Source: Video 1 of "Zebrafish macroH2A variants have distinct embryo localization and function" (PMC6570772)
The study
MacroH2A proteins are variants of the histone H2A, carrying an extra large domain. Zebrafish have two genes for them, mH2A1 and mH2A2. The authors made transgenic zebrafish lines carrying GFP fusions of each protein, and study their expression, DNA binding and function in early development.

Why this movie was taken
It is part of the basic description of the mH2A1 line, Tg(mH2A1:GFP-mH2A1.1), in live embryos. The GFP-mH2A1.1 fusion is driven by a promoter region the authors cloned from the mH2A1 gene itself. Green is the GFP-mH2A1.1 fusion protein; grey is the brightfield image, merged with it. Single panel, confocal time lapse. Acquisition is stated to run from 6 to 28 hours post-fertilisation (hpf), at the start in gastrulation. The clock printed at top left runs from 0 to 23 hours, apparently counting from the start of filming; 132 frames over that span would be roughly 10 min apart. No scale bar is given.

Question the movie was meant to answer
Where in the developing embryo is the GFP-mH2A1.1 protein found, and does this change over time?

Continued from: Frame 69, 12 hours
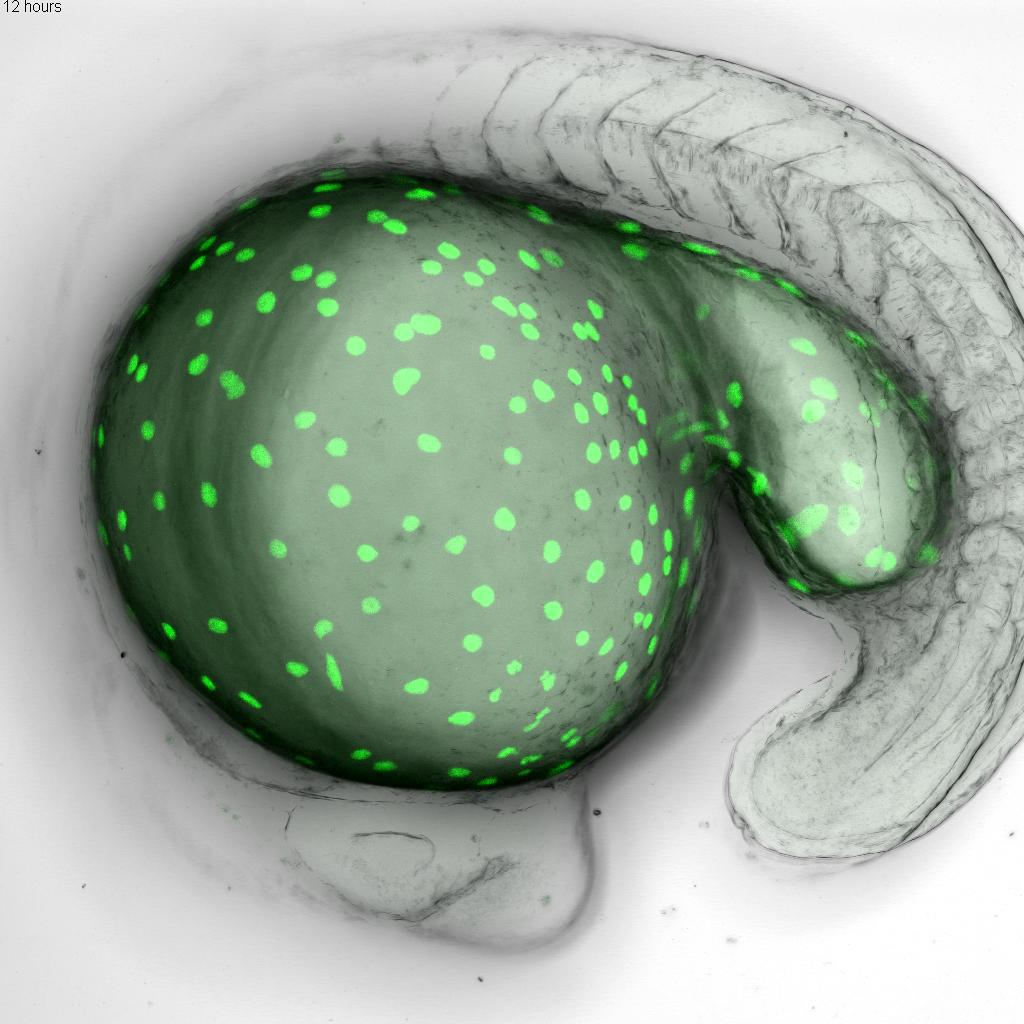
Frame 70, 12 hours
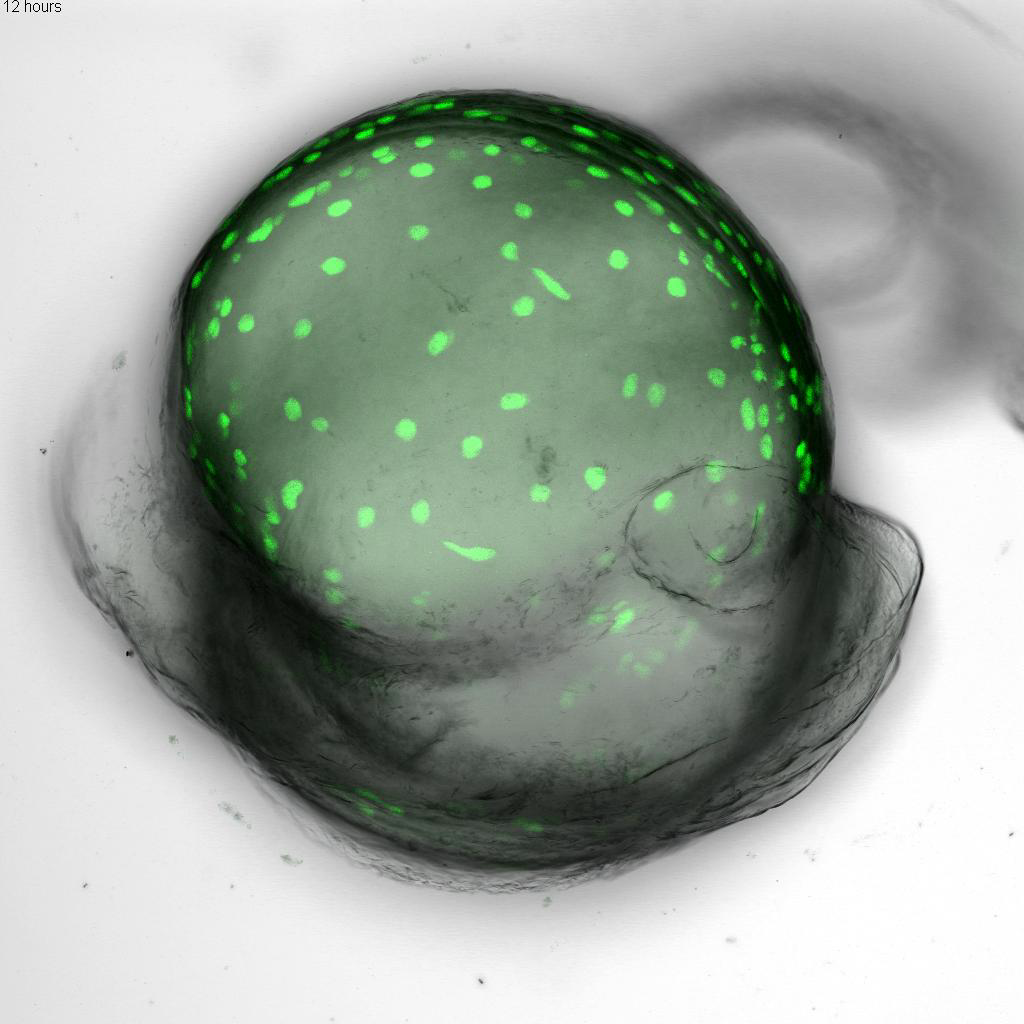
The embryo has rolled over within the same clock hour, so most of this change is a new view rather than new growth. Its head now faces the viewer, while the tail lies far out of focus behind the yolk. At roughly 18 hpf, zebrafish embryos have just begun spontaneous coiling, driven by early spinal motor circuits, so a muscle twitch probably tipped it; no bend is caught here, and passive toppling of a lengthening body is also possible.

The new view shows an optic cup with a curved inner outline, probably the edge of the lens, which supports the earlier reading of the head oval as eye.

GFP-mH2A1.1 still marks sparse nuclei over the newly exposed yolk. Dimmer, blurred nuclei overlap the eye and adjacent head, most likely syncytial nuclei seen through it: they are far too few to be retina or brain cells, though a few labelled head cells cannot be excluded.

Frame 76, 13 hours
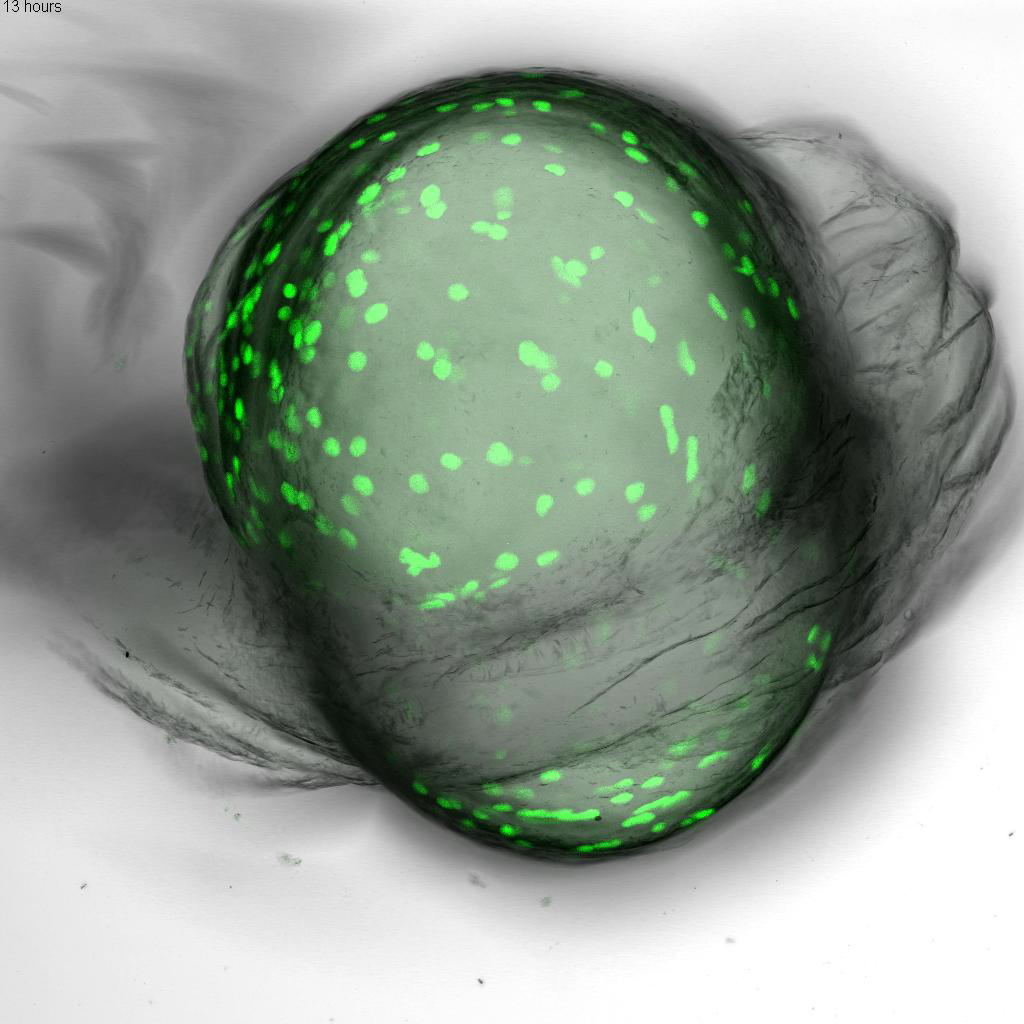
The embryo is now probably moving itself, as expected near 19 hpf, when zebrafish spinal motor circuits drive spontaneous coiling. Its out-of-focus tail changes position repeatedly while the body only rocks, which favours muscle activity over the passive toppling I considered earlier. A larger roll comes late in the interval: the eye leaves view and the trunk swings across the yolk, with the head probably at the far side in a roughly dorsal view. The blurred, repeated tail outlines fit movement during a single acquisition, and the folded contours at the presumed head may partly be the same effect.

Syncytial nuclei now appear on both flanks of the trunk, with only sparse, dim ones behind it, so GFP-mH2A1.1 still shows no clear expression in axial tissue. Many nuclei suddenly look paired, and a rod appeared doubled just before the roll. Since the body was moving, double recording of the same nuclei is likelier than division, and nuclear counts here are unreliable.

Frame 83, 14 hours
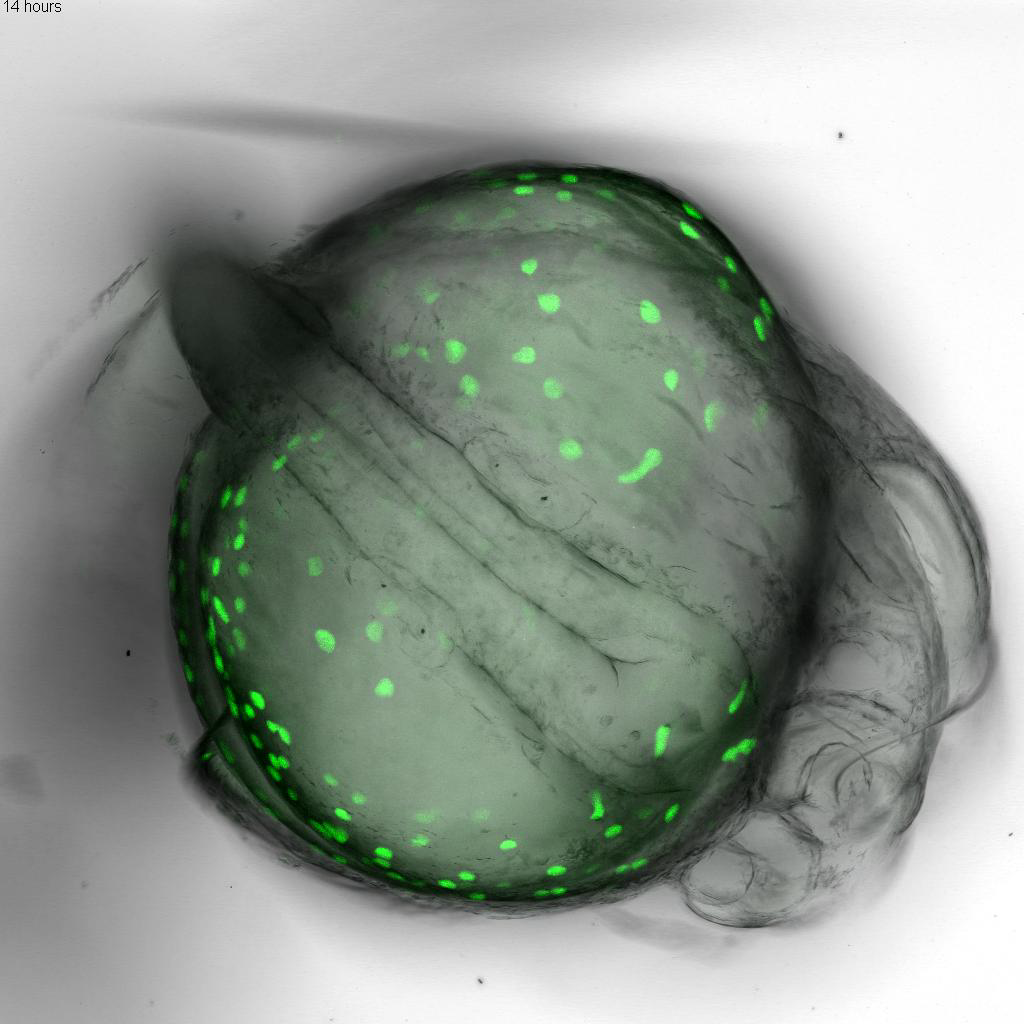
The embryo keeps moving itself. Its tail lies differently in successive frames while the yolk and head stay fairly steady, then the whole body rolls in the last two frames, passing through a stage with doubled yolk outlines. This fits spontaneous coiling, which in zebrafish peaks near 19 hpf and arises from electrically coupled spinal neurons. Single twitches are far too brief to resolve at this sampling.

The hindbrain and anterior trunk now cross the yolk in dorsal view, as a long band with internal parallel boundaries. An oval ear vesicle lies against each side of it, each holding two small dark granules, the young otoliths. These paired ears identify the band, which runs on into a dark, out-of-focus portion of the body, probably trunk or tail bent out of the focal plane. A bright crescent at the head probably belongs to the eye.

Many paired syncytial nuclei, including the doubled rod, became single again when the body steadied, which supports double recording over division. GFP-mH2A1.1 remains bright in nuclei on both sides of the band, with no clear signal in band or head. The lower nuclear density probably reflects the new view, not loss.

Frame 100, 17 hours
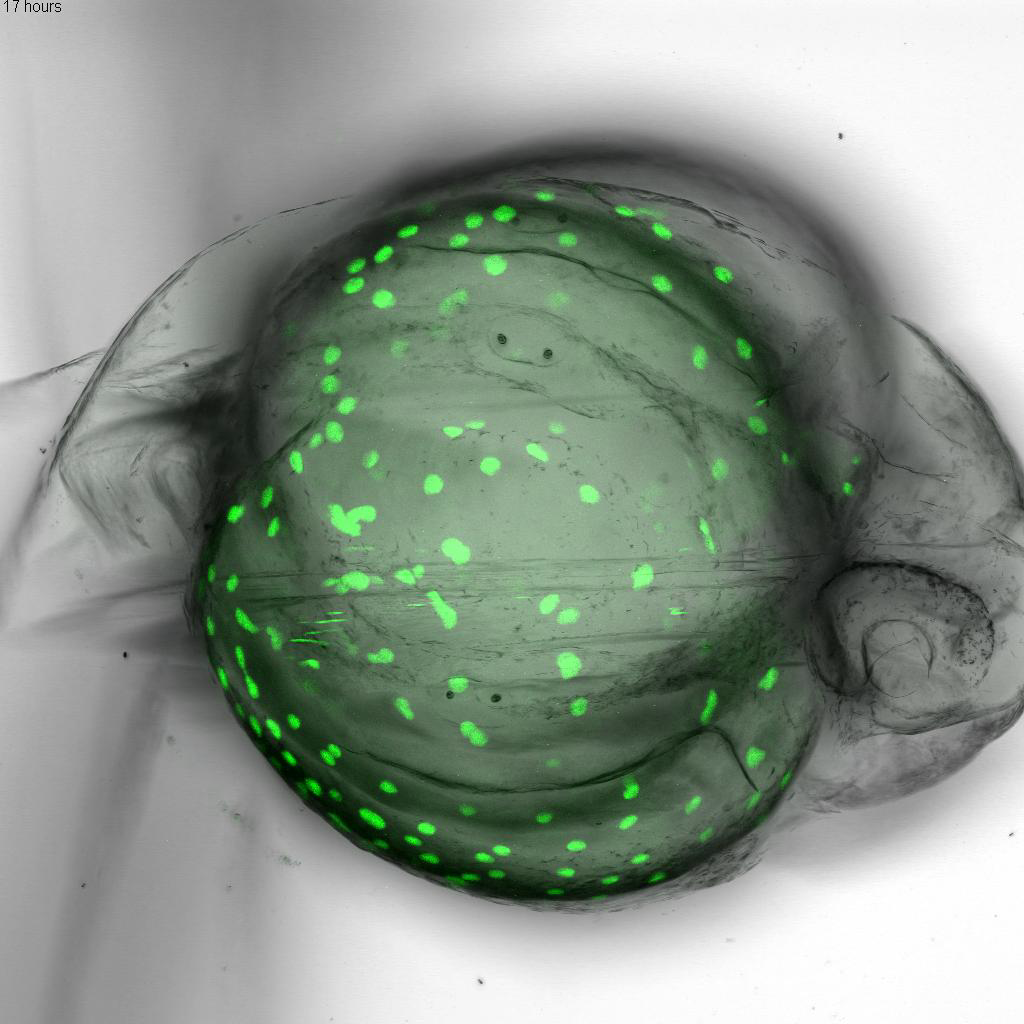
The embryo's sense organs are maturing while its muscles keep throwing it from side to side. The two otoliths in each ear vesicle grow to roughly three times their outline area at the start of this interval, as expected while mineral is added to them. The eye has a round lens set in its cup, and dark specks along the rim are probably the first retinal-epithelium pigment, expected near 23-24 hpf.

The neural axis switches from one side of the yolk to the other and back, sometimes holding a pose across sampled frames, so the body flips in discrete turns, consistent with continued coiling. In the current frame two yolk outlines and streaked nuclei show that two poses were caught within one acquisition. Each pose turns a different flank toward the viewer, so the two otolith pairs are most likely the left and right ears.

GFP-mH2A1.1 remains chiefly in syncytial nuclei, bright on both flanks. A few small labelled spots overlap the back of the head, but they sit in a faint patch of the same haze that covers the yolk, and single-pose views in this interval show the head without them. Displaced syncytial nuclei are therefore likelier than labelled head cells. Nuclear number is too unreliable here to infer division or new expression.

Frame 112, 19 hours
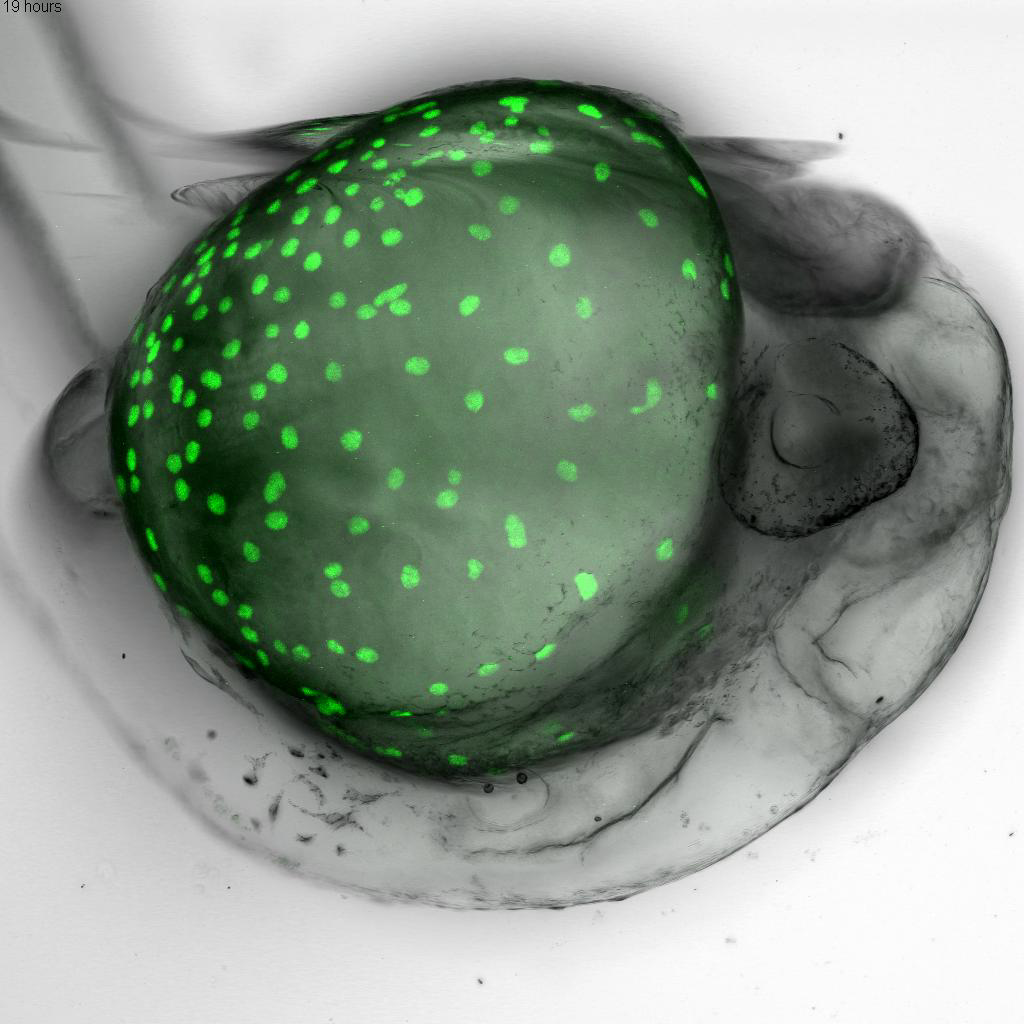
Neural-crest melanophores are beginning to make melanin: dark patches, some clearly branched, now lie behind the ear, where pigment was hard to see before. Small dark spots appear there and along the back around clock 19 hours. The optic cup also looks darker as its retinal epithelium pigments. Both fit zebrafish at about 24-25 hpf. Inflated brain ventricles and a folded midbrain-hindbrain region stand out dorsal to the ear, although the clear profile view helps.

The embryo flips repeatedly, its back alternating between opposite sides of the yolk, consistent with continued muscle-driven movement. Each flip turns the other flank toward the viewer, so left and right ears take turns in view.

GFP-mH2A1.1 remains in syncytial nuclei. The exposed head and back lack clear labelled nuclei, weakening the case for labelled head cells. The denser posterior yolk nuclei probably reflect this view; I see no convincing division.

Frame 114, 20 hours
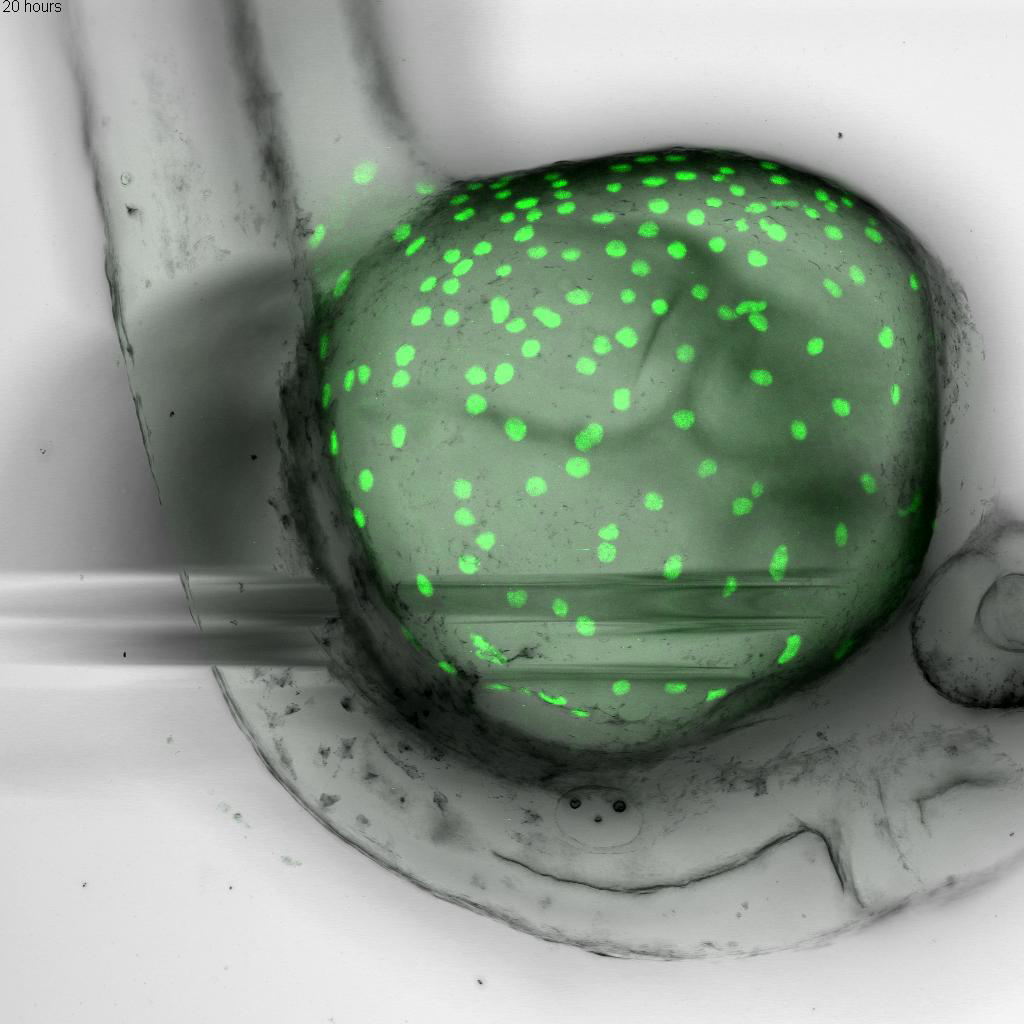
The embryo is still moving itself, with quick twitches on top of larger postural changes. The body rolls and then settles back in side view with its ear exposed. The trunk now extends at a wide angle from the yolk instead of lying out of focus. Zebrafish straighten around this age, but this step mostly looks like a change of pose. Streaks crossing only a narrow band probably record a twitch far shorter than one acquisition.

Midway, a second yolk outline with its own GFP-mH2A1.1 nuclei overlaps the ear. Once the body steadies, the ear, hindbrain and behind-ear skin are clear of labelled nuclei. Those overlapping nuclei were therefore syncytial ones recorded in a second pose, not cells of the ear or skin.

A few blurred nuclei lie at the base of the pale band beneath the trunk, probably the yolk extension, so the fusion still follows yolk rather than muscle or skin. Branched melanophores behind the ear look more numerous, though the flatter view may contribute.

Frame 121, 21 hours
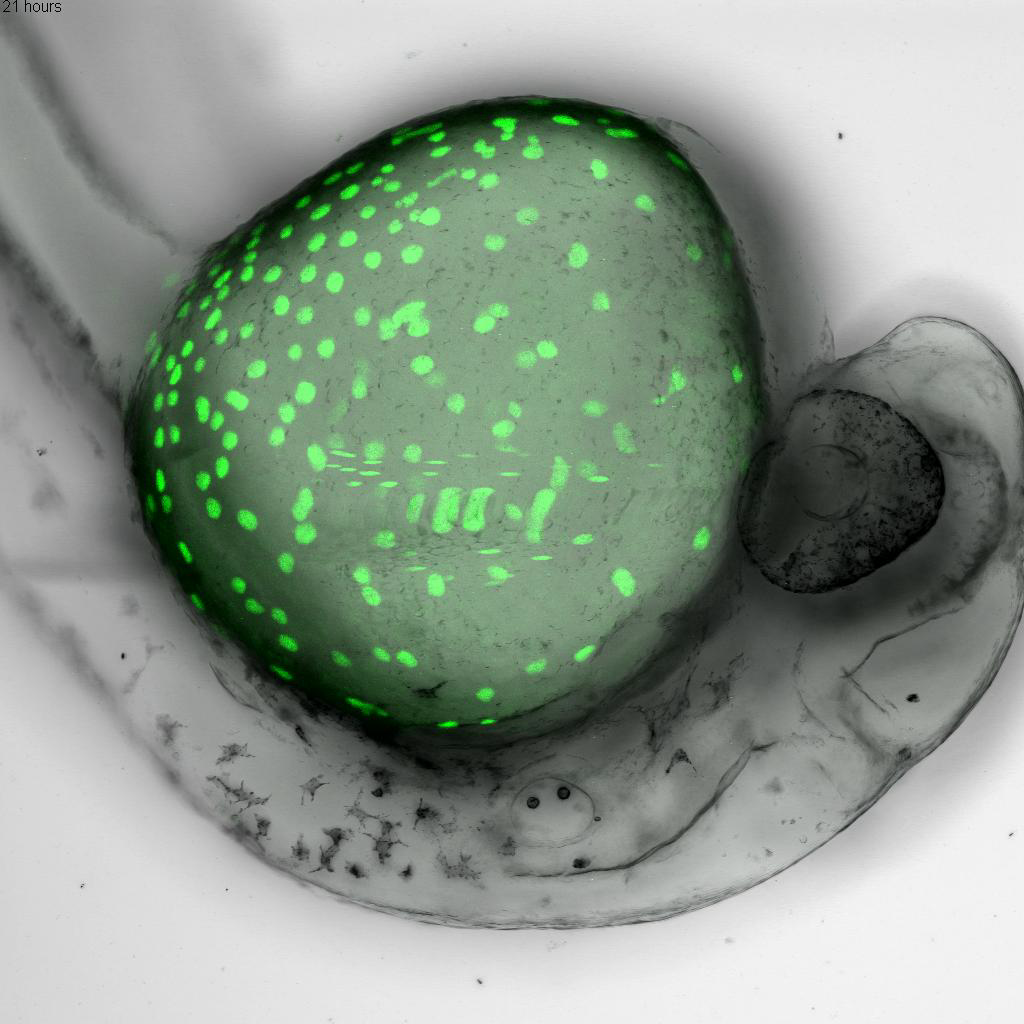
The embryo stays in much the same side pose and keeps twitching. Early on, a blurred shadow, probably the tail, crosses the yolk, then clears as the body shifts and brings the whole eye into view. At the end, syncytial nuclei in one narrow band appear stretched or squashed into slivers while nuclei outside it look normal, so a brief twitch moved the yolk as that band was scanned. Neither the distorted shapes nor the nearby clumps are good evidence of division.

Pigment cells continue to mature, as expected near 27 hpf. Melanophores behind the ear look darker and more branched once they come back into focus, consistent with melanin building up and spreading into cell processes. The eye turns from pale with a dark rim to dark and speckled within one step, too fast for pigment synthesis; the speckled epithelium is real, but the jump is mostly a matter of view.

GFP-mH2A1.1 remains in yolk syncytial nuclei. The well-exposed brain, eye and ear show no clear signal, further weakening the case for labelled head cells.

